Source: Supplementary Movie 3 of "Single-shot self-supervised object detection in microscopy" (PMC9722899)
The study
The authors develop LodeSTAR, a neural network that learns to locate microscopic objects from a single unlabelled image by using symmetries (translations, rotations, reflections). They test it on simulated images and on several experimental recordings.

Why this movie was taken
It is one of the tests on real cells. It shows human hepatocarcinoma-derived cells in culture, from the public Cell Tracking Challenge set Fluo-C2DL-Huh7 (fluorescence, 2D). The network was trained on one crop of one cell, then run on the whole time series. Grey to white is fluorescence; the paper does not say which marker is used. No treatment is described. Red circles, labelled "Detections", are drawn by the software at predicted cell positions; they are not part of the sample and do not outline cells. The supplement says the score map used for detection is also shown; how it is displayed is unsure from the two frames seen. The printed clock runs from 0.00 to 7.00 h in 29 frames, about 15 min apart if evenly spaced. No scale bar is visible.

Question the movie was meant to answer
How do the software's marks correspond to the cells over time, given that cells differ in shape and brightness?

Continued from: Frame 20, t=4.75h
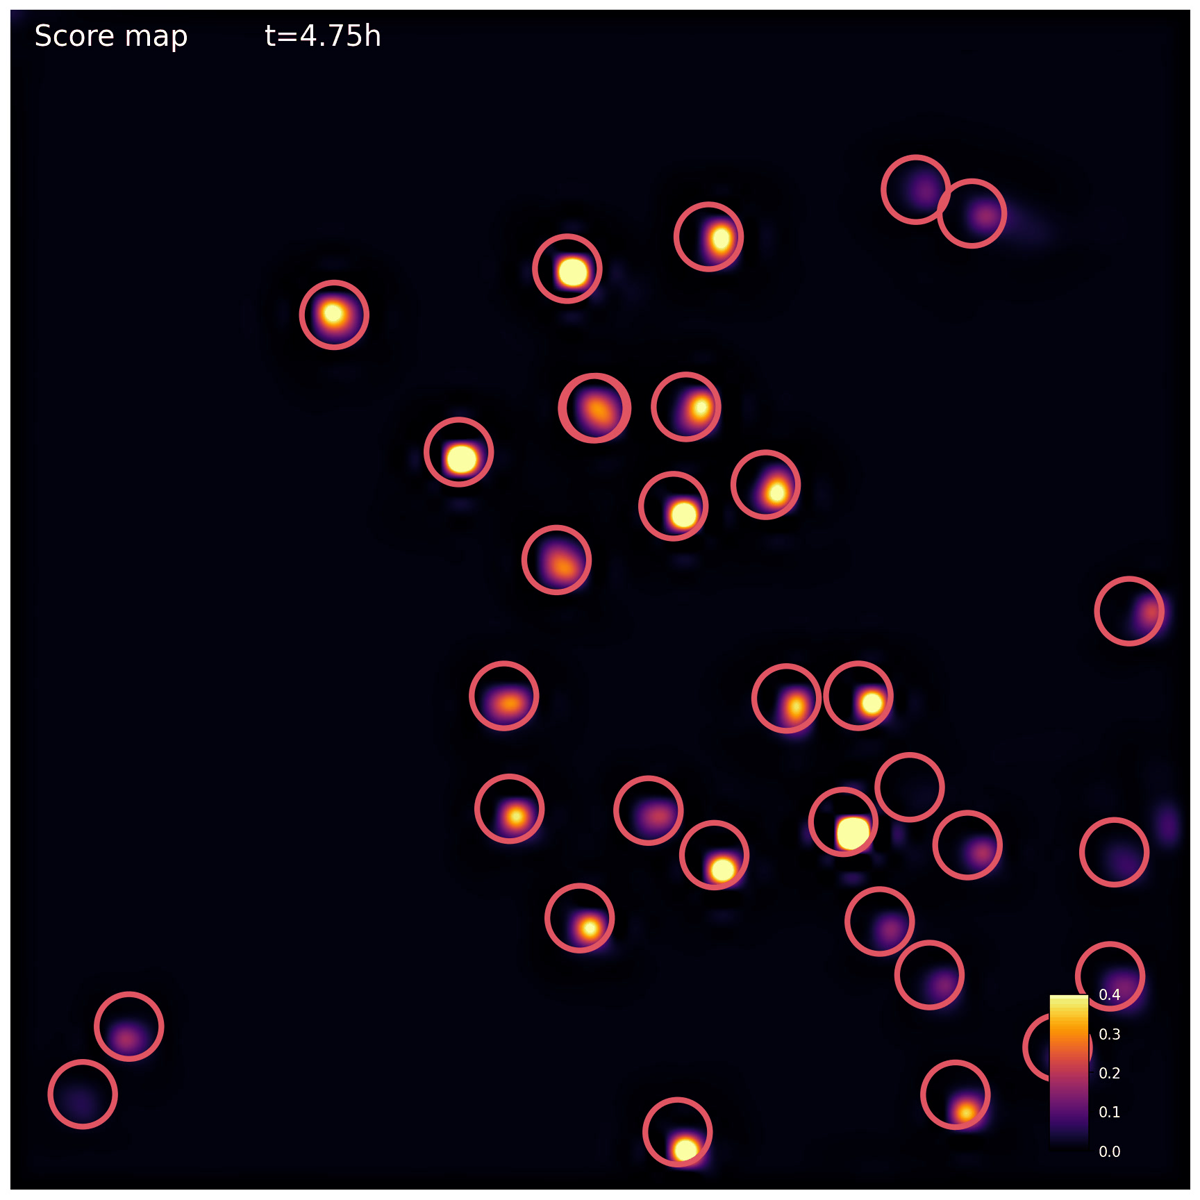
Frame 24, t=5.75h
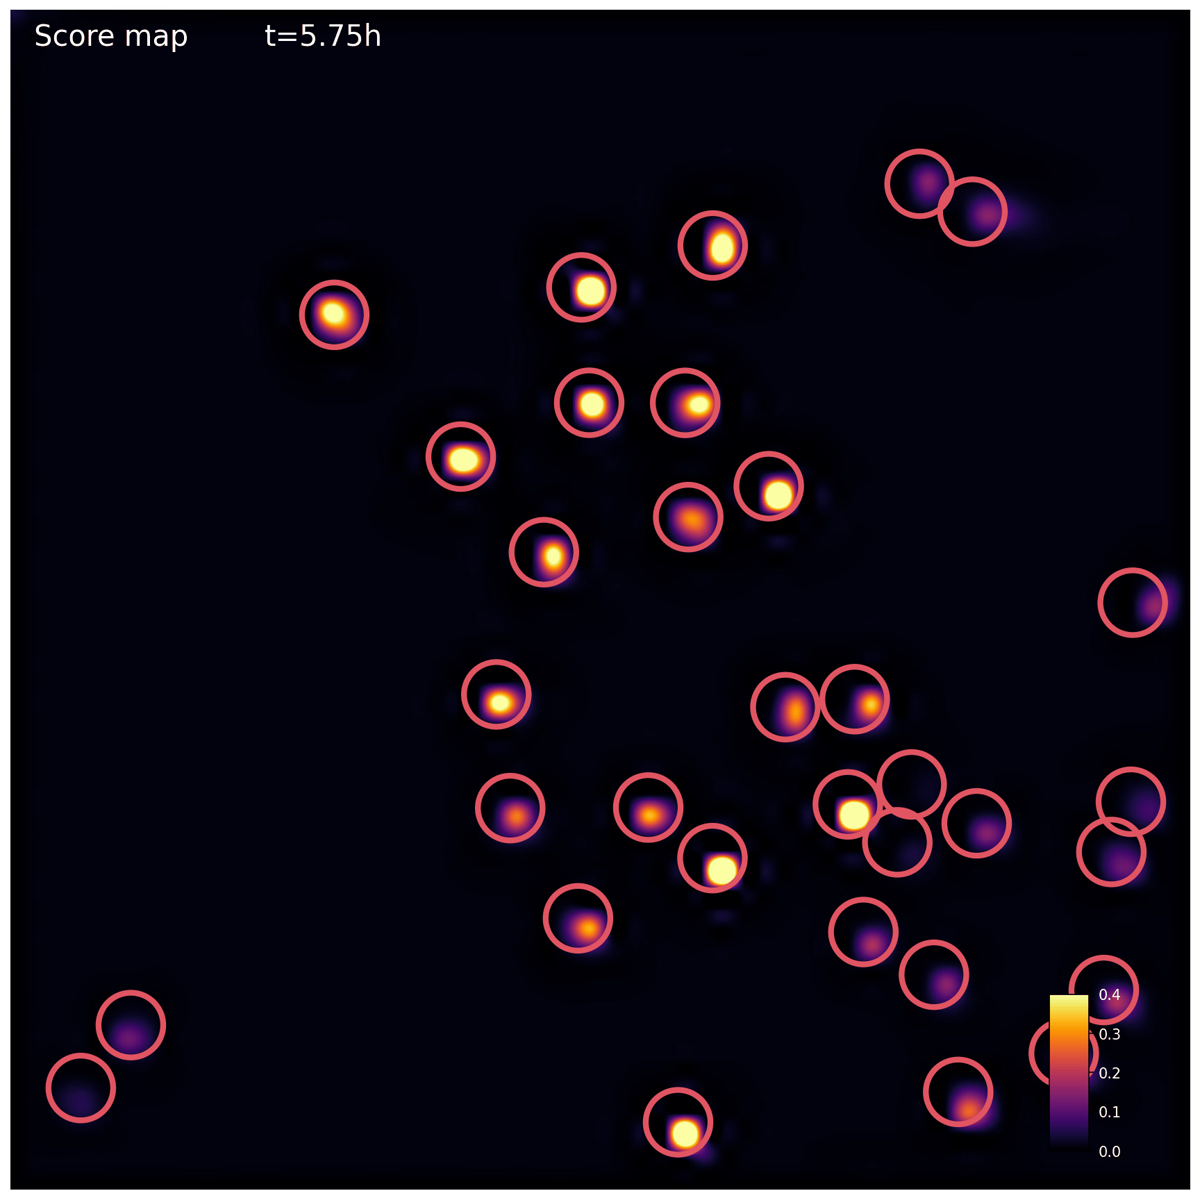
A few cells are moving slowly while most hold position, with no abrupt change that would suggest another division. The cell at the top of the bright cluster, probably the one that had stalled, moves back toward its neighbours in small steady steps, which extends the slight return seen earlier and fits a migrating cell that has reversed direction. The right-hand faint nucleus and the bright cell beside it shift the same way by similar amounts, so they are no longer clearly separating.

The missed partner nucleus is probably marked again from 5.25 h, between these two. The higher mark comes and goes, so of last note's two options cytoplasm now looks likelier, though its score is too low to be sure. At the right edge, a previously unmarked object edges inward and is marked by 5.75 h, probably a cell migrating into view.

Inside the cluster, one cell's peak weakens and broadens while a double-marked neighbour becomes one sharp peak. Changing cell shape may contribute, but marker level and granules cannot be inferred.

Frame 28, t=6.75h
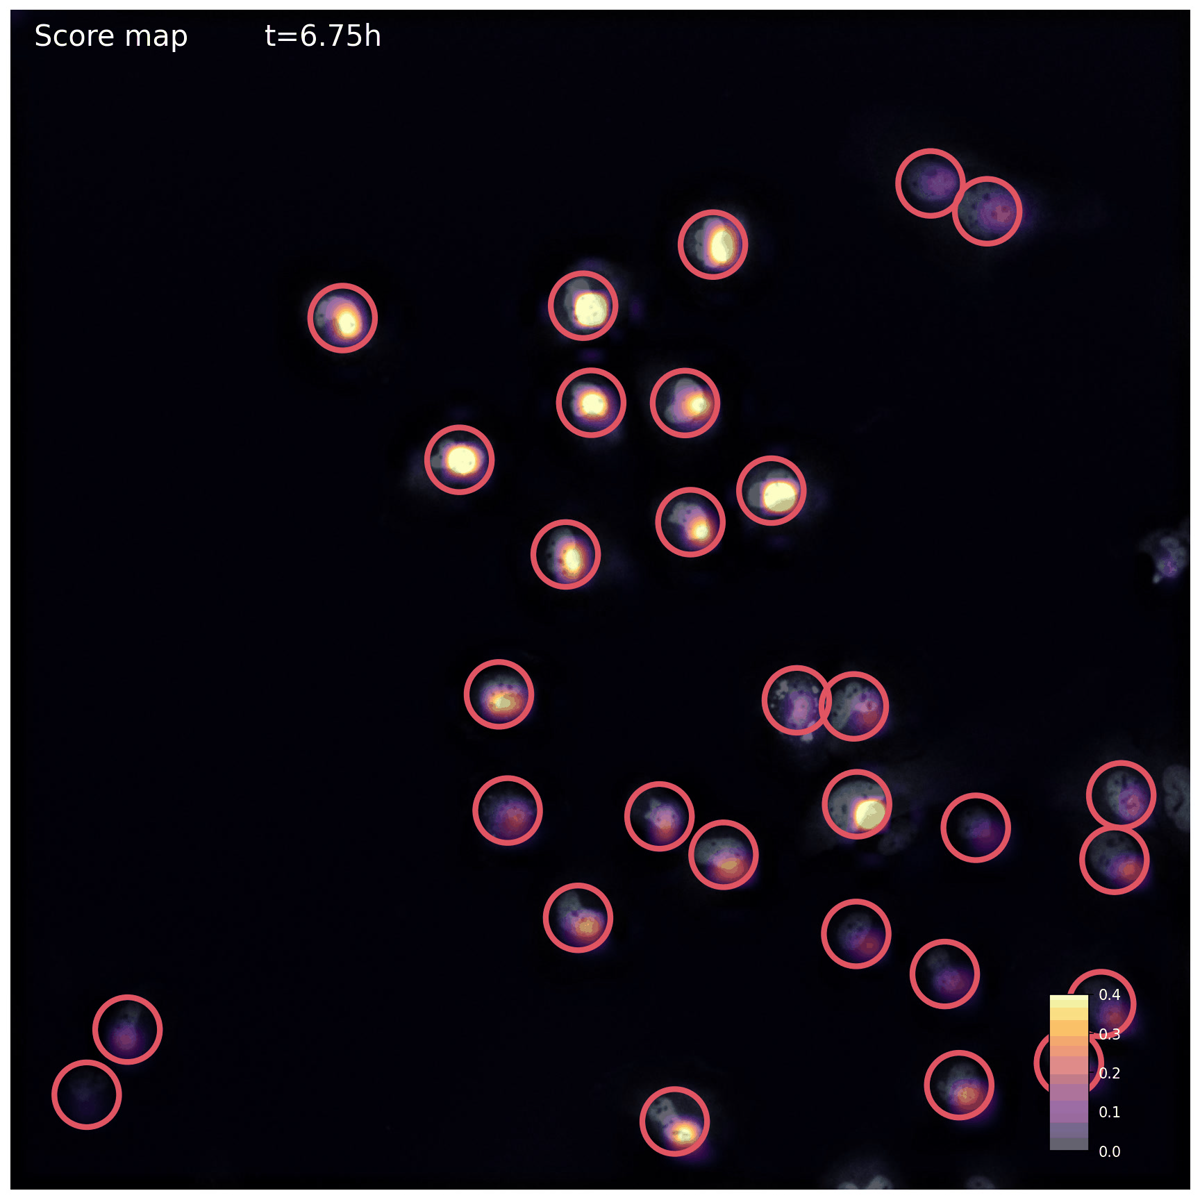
The granule-bearing state is again visible in one cell. As fluorescence fades back in under the score map, the left central cell shows bright puncta around its nucleus, now as fewer, larger clumps, while its neighbour shows none clearly. If these are stress granules, that cell probably remains under persistent stress, though the hidden hours could include dissolution and re-formation. None are seen around the upper-right pair, although theirs showed through a similar overlay at 3.75 h. The left cell's score falls over the hour, perhaps because its changing shape matches the trained cell less well.

The cell at the top of the bright cluster continues back toward its neighbours, mostly after 6.00 h, with faint cytoplasm trailing behind, so its reversal looks sustained.

A faint nucleus lies between the bright cell and the right-hand daughter nucleus, confirming the partner, now unmarked. The two lie more than two nuclear widths apart, which fits separate daughter cells. Only haze lies near the lost higher mark, supporting cytoplasm.

The object newly marked at the right edge is a well-formed nucleus inside the border, so a cell did migrate into view. A different one, the formerly compact cell higher on that edge, has lost its mark since 6.00 h and is now an irregular, punctate cell partly out of view. Circles sit over nuclei while peaks fall to one side, supporting network bias.

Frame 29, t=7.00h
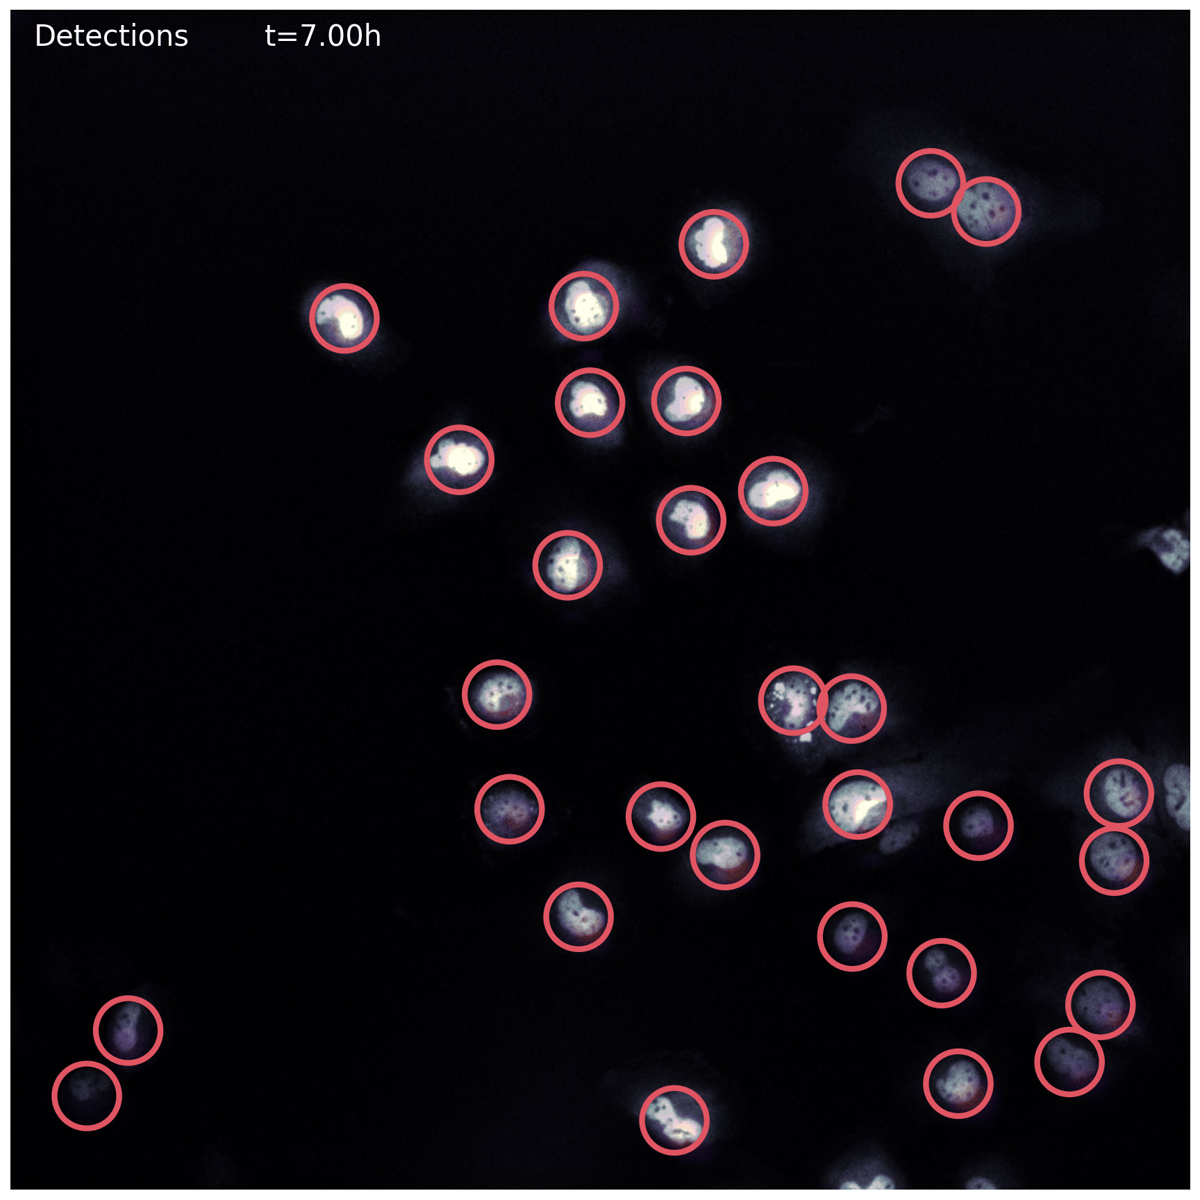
Only one cell still shows a clear set of granules while others have cleared. With fluorescence almost fully restored, the left central cell holds coarse bright puncta around its nucleus and just below it, while its touching neighbour has a clear nucleus and none. The upper-right pair, the dim cell beside it and the faint lower-right cell no longer show the puncta they carried at 3.25 h. Faint nuclei are about as bright as before, so bleaching or display dimming does not explain the loss; the granules probably dissolved during the hidden hours, although a focus change is possible. In other work, stress granules disassemble several hours after stress is relieved (PMC4284772). The differences suggest that each cell recovers on its own schedule.

Most cells stay put. The right-edge cell lies partly out of view, with faint cytoplasm extending inward from its bright body.

The faint daughter nucleus remains unmarked beside the bright cell, whose spread cytoplasm accounts for the earlier haze. The newly arrived right-hand nucleus carries dark elongated slits inside an intact outline. This differs from the plate in the dividing cell, which had no nuclear outline, so the slits are more likely elongated nucleoli or folds than mitotic chromosomes.

Most nuclei are marked once, even very faint ones; a two-lobed nucleus, possibly two overlapping, shares one mark, and edge cells are missed.

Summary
These Huh7 cells keep their marker, YFP-TIA-1 according to the dataset's description (PMC10333123), mainly in the nucleoplasm, with dark nucleoli and faint cytoplasm. Several also hold bright cytoplasmic puncta. These are probably stress granules, where stalled mRNAs gather and from which they can return to translation.

The puncta follow different courses. The right central cell loses nearly all of its puncta by 1 h. Its left neighbour has them up to 3.75 h and again, as fewer and coarser clumps, at 7 h. The upper-right pair and a faint lower-right cell still show them at 3.25 h but not at 7 h; a dim cell beside the pair loses its fine puncta gradually. Faint nuclei do not dim, so bleaching is not the cause. The score map hides fluorescence for much of the time between, so re-formation is possible.

One faint cell divides. A dark plate crosses it at 0 and 0.25 h, two joined bodies are seen at 0.5 h, and two nuclei lie side by side by 1 h. They drift apart to more than two nuclear widths by 7 h. No membrane between the daughters is resolved, so completed cytokinesis is inferred.

Most other cells stay near their places. One cell at the top of the bright cluster moves outward from about 1 to 3 h, stalls, then returns, mostly after 5 h. Another enters at the right edge from about 5.75 h. No clear death is seen.

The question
The movie answers this partly. Most nuclei carry one mark, whether bright or faint, round or indented, as 2.00 h and 7.00 h show. The marks follow migrating cells and tolerate puncta. Scores range from above 0.4 over many bright cells to below 0.1 over some faint ones (5.75 h), so confidence is broadly higher for brighter cells.

There are errors: single nuclei are marked twice (0.00 and 3.75 h), one of the paired nuclei is missed (0.00 h), two new daughter nuclei share one mark (1.00 h), marks fall on cytoplasm (2.50 and 2.75 h, probably 4.00 and 5.75 h), and a faint daughter nucleus and edge cells are missed (7.00 h). Marks locate nuclei rather than cell outlines. Without reference annotations, and with fluorescence hidden mid-movie, accuracy cannot be measured.

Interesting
Neighbouring cells differ in puncta although they share medium, and the brightest cells show none clearly. This could mean that stress and recovery are cell-specific and not simply driven by marker overexpression. I am confident of the difference, but only moderately that these are stress granules. Test by co-staining G3BP1 and poly(A) RNA, and by adding cycloheximide, which reduces arsenite-induced stress granules in other cells (PMC3088712).

Many nuclei are deeply indented around a rounded, dim region, and their outlines change over hours; the leftmost cell is C-shaped at 2 h and more compact and lobed at 7 h. Centrosome-linked cytoskeleton may deform soft nuclei. The shapes are clear, the cause a guess. Test with lamin, centrosome and Golgi labels, and by depolymerising microtubules.

A marker meant for RNA granules also reports mitosis: the chromosomes exclude it as a dark plate, and it is concentrated in two daughter nuclei within about 45 min of the last plate. I am confident of the nuclear division, less so of its exact phases. The dark slits in an intact nucleus at 7 h are different, probably elongated nucleoli or folds. Test with a live histone marker, a membrane or lamin label and frames every few minutes.

